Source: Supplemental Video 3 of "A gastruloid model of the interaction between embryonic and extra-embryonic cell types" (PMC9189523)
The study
The authors aggregate mouse embryonic stem cells (ESCs) with extraembryonic endoderm (XEN) cells to make "XEN enhanced gastruloids" (XEGs), and compare them with gastruloids made from ESCs alone.

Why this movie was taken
It is one of three movies (3-5) following SOX1, a neural progenitor marker, in XEGs; movies 6-8 show ESC-only gastruloids. The file has no caption of its own, so this identification rests on its number and the text. The ESCs carry a Sox1-GFP reporter (green); the grey image appears to be transmitted light. XEGs were seeded with 150 ESCs and 50 XEN cells and given the WNT activator CHIR99021 from 48 to 72 h. At 72 h after seeding they were moved to an imaging chamber and imaged every 40 min for 24 h (35 frames here) on an epifluorescence microscope. The related figure shows single z-planes. One panel; a white scale bar is drawn, but its length is not stated for this file.

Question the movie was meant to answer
Does SOX1 reporter signal change during this last day of culture, where, and how are the cells carrying it arranged?

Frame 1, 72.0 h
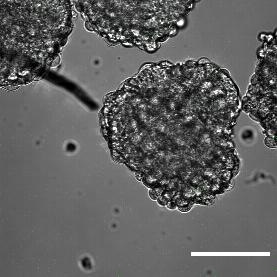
Each aggregate is a small mouse embryo model: about 150 embryonic stem cells seeded with 50 XEN cells, which represent the primitive-endoderm lineage that makes yolk sac endoderm and lays down basement membrane. The WNT activator CHIR, given from 48 to 72 h, has just been removed. In ESC-only gastruloids, polarity is intrinsic; the pulse drives a transient Brachyury response throughout and then enhances that polarity, giving a post-occipital axis that includes Sox1-positive cells but no brain (PMC5702072). Sox1 alone is therefore not proof of a XEN effect. XEN cells could still favour neural fate, through secreted signals such as WNT inhibitors like DKK1, or through matrix. The Sox1 promoter drives GFP in the ESC-derived cells, so GFP will mark those entering the neural progenitor state, with a lag while the protein matures.

At 72 h the central aggregate shows no GFP above background, so its cells have probably not yet committed to neural fate. They form one cohesive, nearly round mass with a shallow indentation on one flank, without a clear lumen or layered epithelium. Rounded cells bulge from the surface, most loosely at one end; they could be weakly adherent, dividing or being shed. The XEN cells are unlabelled, so their position cannot be read. The indented outline alone does not establish an anterior–posterior axis.

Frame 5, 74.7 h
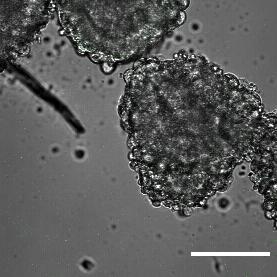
The central aggregate is meeting its neighbours before any detectable neural reporter has come on in its own cells. Its flank facing the right-hand aggregate has gone from a point contact to a broad junction with no clear gap, and the upper neighbour now lies almost against it. E-cadherin on exposed ESC-derived cells could join such surfaces within hours, so this may be the start of fusion, though overlap at different depths would look similar. The indentation seen at 72.0 h gives way to a waist on the opposite flank at 72.7–73.3 h, which is nearly gone by 74.7 h. Such a quick change of side fits the whole aggregate rolling better than tissue remodelling, and shows that this outline is not an axis.

Sox1-GFP remains near background in the central aggregate, but a weak patch recurs near the edge of the upper neighbour from 72.7 h, clearest at 74.0 h. A few cells there may be starting to activate Sox1, although autofluorescence from dying cells could explain so faint a signal. Rounded cells still cling to the surfaces, showing that the outer layer has not smoothed into an epithelium.

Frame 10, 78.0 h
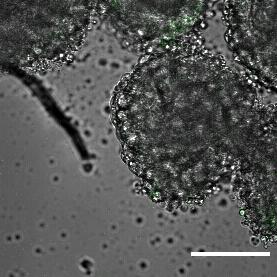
Neural reporter expression is now clearly starting, and it is local and uneven between aggregates. In the upper neighbour, the faint edge patch strengthens and extends along the rim by 77.3 h, then looks brightest beside the central aggregate at 78.0 h. This persistence supports Sox1 activation over autofluorescence, although rotation could account for the shift in position. The right-hand neighbour has a GFP-positive region near its far end from 76.0 h. The central aggregate has a small spot among rounded cells at its lower edge from 76.7 h, where dying cells remain possible, and otherwise only a barely detectable haze. Falling WNT activity after CHIR removal, perhaps helped by XEN signals, may be releasing some cells into neural fate.

The junction with the right-hand neighbour broadens and its notch fills, as fusion or simple overlap would do. The upper contact reopens at 76.0 h before re-forming, so it was not yet firm. A further aggregate arrives from the upper right, nearly touching by 78.0 h. Along its free flank, the central aggregate smooths and shows a distinct outer band of cells, possibly early epithelial organisation; whether these are XEN cells cannot be read. Loose round bodies multiply in the medium, probably shed cells and their remains.

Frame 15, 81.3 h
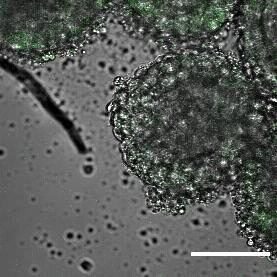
Neural reporter expression is spreading from isolated patches to broad regions of several aggregates. In the upper neighbour, Sox1-GFP extends along much of the lower margin by 80.7 h, and the left-hand neighbour, near background until about 80.0 h, has a clear domain near its edge by 81.3 h. The upper-right neighbour, now pressed against the central aggregate, also becomes weakly positive. Such different onset times suggest each aggregate crosses into neural fate on its own schedule as the CHIR effect fades, though GFP maturation blurs the timing.

The central aggregate's signal rises gradually, almost threefold on average from 78.0 h, and becomes visible as weak, scattered GFP from 80.7 h, mainly in its lower part and along the free flank. Its core stays dimmer; light loss through thick tissue could exaggerate that contrast. The earlier lower-edge spot lay among loose rounded cells and is gone by 80.0 h; faint signal in loose cells there at 80.7 h suggests cells being shed, not the seed of the domain.

In the upper neighbour, GFP lies inside a smooth tissue boundary with mostly negative rounded cells outside, so that contact still looks like apposition, not fusion. The central aggregate's outer band is again interrupted by bulging cells, so it is not yet a stable epithelium.

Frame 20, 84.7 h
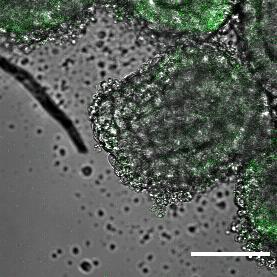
Neural progenitors are consolidating into a continuous domain in the upper neighbour, where Sox1-GFP brightens steadily from 82.0 h and by 84.7 h fills a curved band just inside its smooth boundary. Cells outside that boundary stay mostly negative, and the lower-right neighbour shows a similar arrangement, with GFP lying beneath rounded, dim cells. Such sharp sorting suggests the neural cells are becoming a coherent tissue, probably an epithelium, since neural progenitors elsewhere polarise against basement membrane. XEN cells could supply that matrix, but whether the negative outer cells are XEN, non-neural ESC progeny or dying cells cannot be read.

The central aggregate lags: its GFP is still weak and patchy, but it doubles on average and becomes lopsided, nearly twice as strong toward the neighbours as in the free end, where there was little difference at 81.3 h. So regional neural activation has begun. A dark internal line persists from 82.0 h inside the lower flank, perhaps a fold or tissue boundary. The free end extends and tapers, through growth, remodelling or drift, while loose cells protrude below. A dark seam and a deeper notch now mark part of the right-hand contact, so fusion there looks unlikely.

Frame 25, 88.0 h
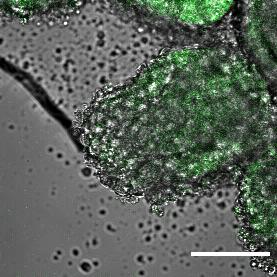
The central aggregate is now catching up, and its regional difference sharpens. Its Sox1-GFP roughly doubles again by 88.0 h, continuing the steady rise and not marking a sudden onset, as a growing pool of expressing cells and stable GFP would give. It covers much of the half facing its neighbours, including the previously dim core, with brighter patches along two opposite flanks. The tapered free end brightens less and stays under half as bright as the middle while it extends. Such asymmetry could reflect patterned fates, with cells there retaining a non-neural or posterior identity, or shared signals from neighbours; without a mesodermal marker neither can be confirmed.

Along the lower flank, GFP now stops at a margin with dim cells outside, resembling the upper neighbour's earlier arrangement and probably reflecting sorting of neural from non-neural cells. The upper neighbour itself brightens further, consistent with reporter accumulating in cells that stay neural.

A dark seam also separates the central aggregate from its upper-right neighbour, so those two remain distinct tissues. The internal dark line is faint at 85.4 h and again from 86.7 h, but a short stretch is still in the same place at 87.4–88.0 h, so the structure has probably moved out of focus and not disappeared.

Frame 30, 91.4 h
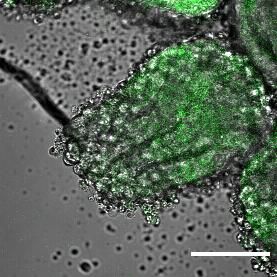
The central aggregate's neural domain is consolidating and starting to look like organised tissue. Sox1-GFP strengthens about 1.6-fold on average, turning scattered patches in the core and the half facing the neighbours into a more continuous region by 90.7–91.4 h, as expected if more cells activate Sox1 and stable GFP accumulates. The aggregate also lengthens without widening, so it elongates in the direction of its free end. That end stays comparatively dim, about a third as bright as the middle; brief speckles there do not grow into a domain, so the regional difference persists.

The dark line inside the lower flank sharpens from 88.7 h, lengthens toward the free end by 90.7 h and remains, separating a GFP-positive flank strip from the core; a fainter, roughly parallel line lies in the core by 91.4 h. Their return to the same place favours a lasting structure. These lines may be folds, slit-like lumens or interfaces between neural layers, but transmitted light cannot show cell polarity.

Along the upper flank, a smoother margin now separates GFP-positive tissue from dim rounded cells, extending the sorting seen below. Loose cells also cluster at the free tip, possibly being shed.

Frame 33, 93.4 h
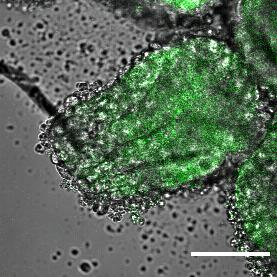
The neural cells along the lower flank are forming a more distinct layer. Sox1-GFP there grows from a patch into a bright segment at the neighbour-facing part by 92.7–93.4 h, continued toward the free end by a dimmer stretch and then speckled signal. The segment is bounded outside by a smooth margin with dim cells beyond it and inside by the dark line, which persists in every frame. That persistence strengthens the case for a real fold, slit-like lumen or tissue interface. A band with two defined faces is what a neural epithelium would look like, but apical markers would be needed to show polarity. The fainter core line blurs at 92.7 h and sharpens again at 93.4 h, so it remains less certain.

GFP also strengthens through the core and reaches further toward the free end, whose tip remains dimmest; a dark fibre now overlies and shades part of that tip. The regional difference holds, although its boundary is probably advancing as more cells switch on Sox1 or accumulate GFP. At the lower side of the free end, a single rounded GFP-positive cell stands out from the edge at 92.0 h, is detached at 92.7 h and is gone by 93.4 h, so some reporter-positive cells are shed; it may be a dying cell.

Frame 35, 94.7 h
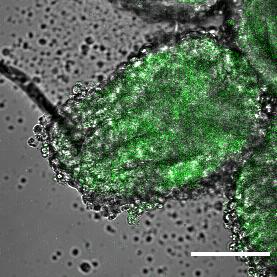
By 94.7 h the central aggregate is holding its neural organisation. Sox1-GFP still fills the core and the half facing its neighbours, with slightly more speckled signal toward the free end, whose tip stays dimmest, partly under the fibre. Its average signal barely changes from 93.4 h, so the earlier steep rise has paused; the interval is too short to tell a plateau from a lull, and a small change of focal plane could also contribute.

The dark line inside the lower flank persists, and the core line is visible in every frame, which makes it more credible as a fold, slit-like lumen or tissue interface. The lower GFP band keeps its bright segment near the neighbours, separated by a dimmer stretch from the signal toward the free end.

A thin lighter gap opens between the dim rims of the central aggregate and its upper neighbour, which moves further out of view. Their GFP-positive tissues never merged, so that contact was apposition of outer cells, not fusion. Below the free end, some bulging cells settle into a smoother outer edge. A weakly GFP-positive cluster stays outside the lower margin, perhaps extruded neural cells or autofluorescent dying ones, so sorting is incomplete or cells are being shed.

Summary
Each aggregate combines ESCs, which can become neural or mesodermal, with XEN cells that probably supply matrix and signals favouring neural fate. CHIR was removed at 72 h, and falling WNT activity may then have let cells activate Sox1, though the movie does not test this cause. At 72 h the central aggregate was compact and without detectable Sox1-GFP. A faint patch in the upper neighbour, clearest early at 74.0 h, strengthened by 77–78 h, and the left neighbour followed near 81 h. The central aggregate's signal rose smoothly: weak scattered GFP was visible from 80.7 h, the side facing its neighbours led by 84.7 h, and a broad domain was present by 91.4 h. The average roughly doubled between 81.3 and 84.7 h and again by 88.0 h, then levelled off after 93.4 h. GFP extended toward the free end, whose tip stayed dimmest. Meanwhile the aggregate grew from nearly round (length about 1.1 times width) to tapered (about 1.55 times by 90.0 h), with little change in width after 84.7 h. Dim cells came to lie outside the GFP-positive tissue, dark internal lines divided it, and cells or their remains collected in the medium, mostly between 76 and 81 h. Dim tissue and a late gap kept it apart from the upper neighbour, and seams marked the other contacts, so fusion is not supported.

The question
Mostly answered for change and place. The central aggregate goes from background (72.0 h) to weak, already lopsided patches (84.7 h) to a broad domain (91.4 and 94.7 h), and its neighbours switch on at other times. Signal begins in local patches, then fills the inner tissue, leaving outer cells and the free tip dimmer. Arrangement is less certain. Smooth margins and dark lines (91.4–94.7 h) suggest layered neural tissue, but epifluorescence and transmitted light show neither polarity nor a proven lumen. Stable GFP blurs new activation with accumulation. In movies 6–8, taken to be ESC-only, a compact GFP domain already occupies one end in the first frame, and much of the aggregate stays negative; here GFP spreads through most of the tissue. That contrast fits a XEN effect. However, movies 4–5, taken to be XEGs, also start bright, and start times and display scales are not stated, so onset times and amounts cannot be compared. ESC-only gastruloids also make Sox1-positive cells (PMC5702072), so Sox1 alone does not show what XEN cells add.

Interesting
First, dim cells form an outer rim around GFP-positive tissue, clearest at 84.7 h in the upper neighbour and 94.7 h in the central aggregate. They could be XEN cells sorted outward, non-neural ESC progeny or dying cells; a few GFP-positive cells also lie outside, and one detaches at 92.0–92.7 h. I am fairly confident of the rim, not its identity; labelled XEN cells, laminin staining and a death dye would test it.

Second, the central aggregate elongates while its tapered end lags in GFP, at about a third of the middle's level at 91.4 h and two fifths at 94.7 h, partly shaded by a fibre by then. This could reflect a posterior, non-neural pole or only later activation. Confidence is low to moderate; a Brachyury reporter with Sox1-GFP, in isolated aggregates to exclude neighbour effects, would help.

Third, a dark line inside the lower flank is present from 82.0 h, blurs in several frames between 85.4 and 88.0 h and stays sharp in the same place from 88.7 h. It may be a fold, slit-like lumen or tissue interface; movies 4–5 show similar dark slits within GFP-positive tissue late on. I am fairly sure it is real structure, unsure which; confocal or light-sheet imaging with ZO-1, aPKC and laminin staining would distinguish these.

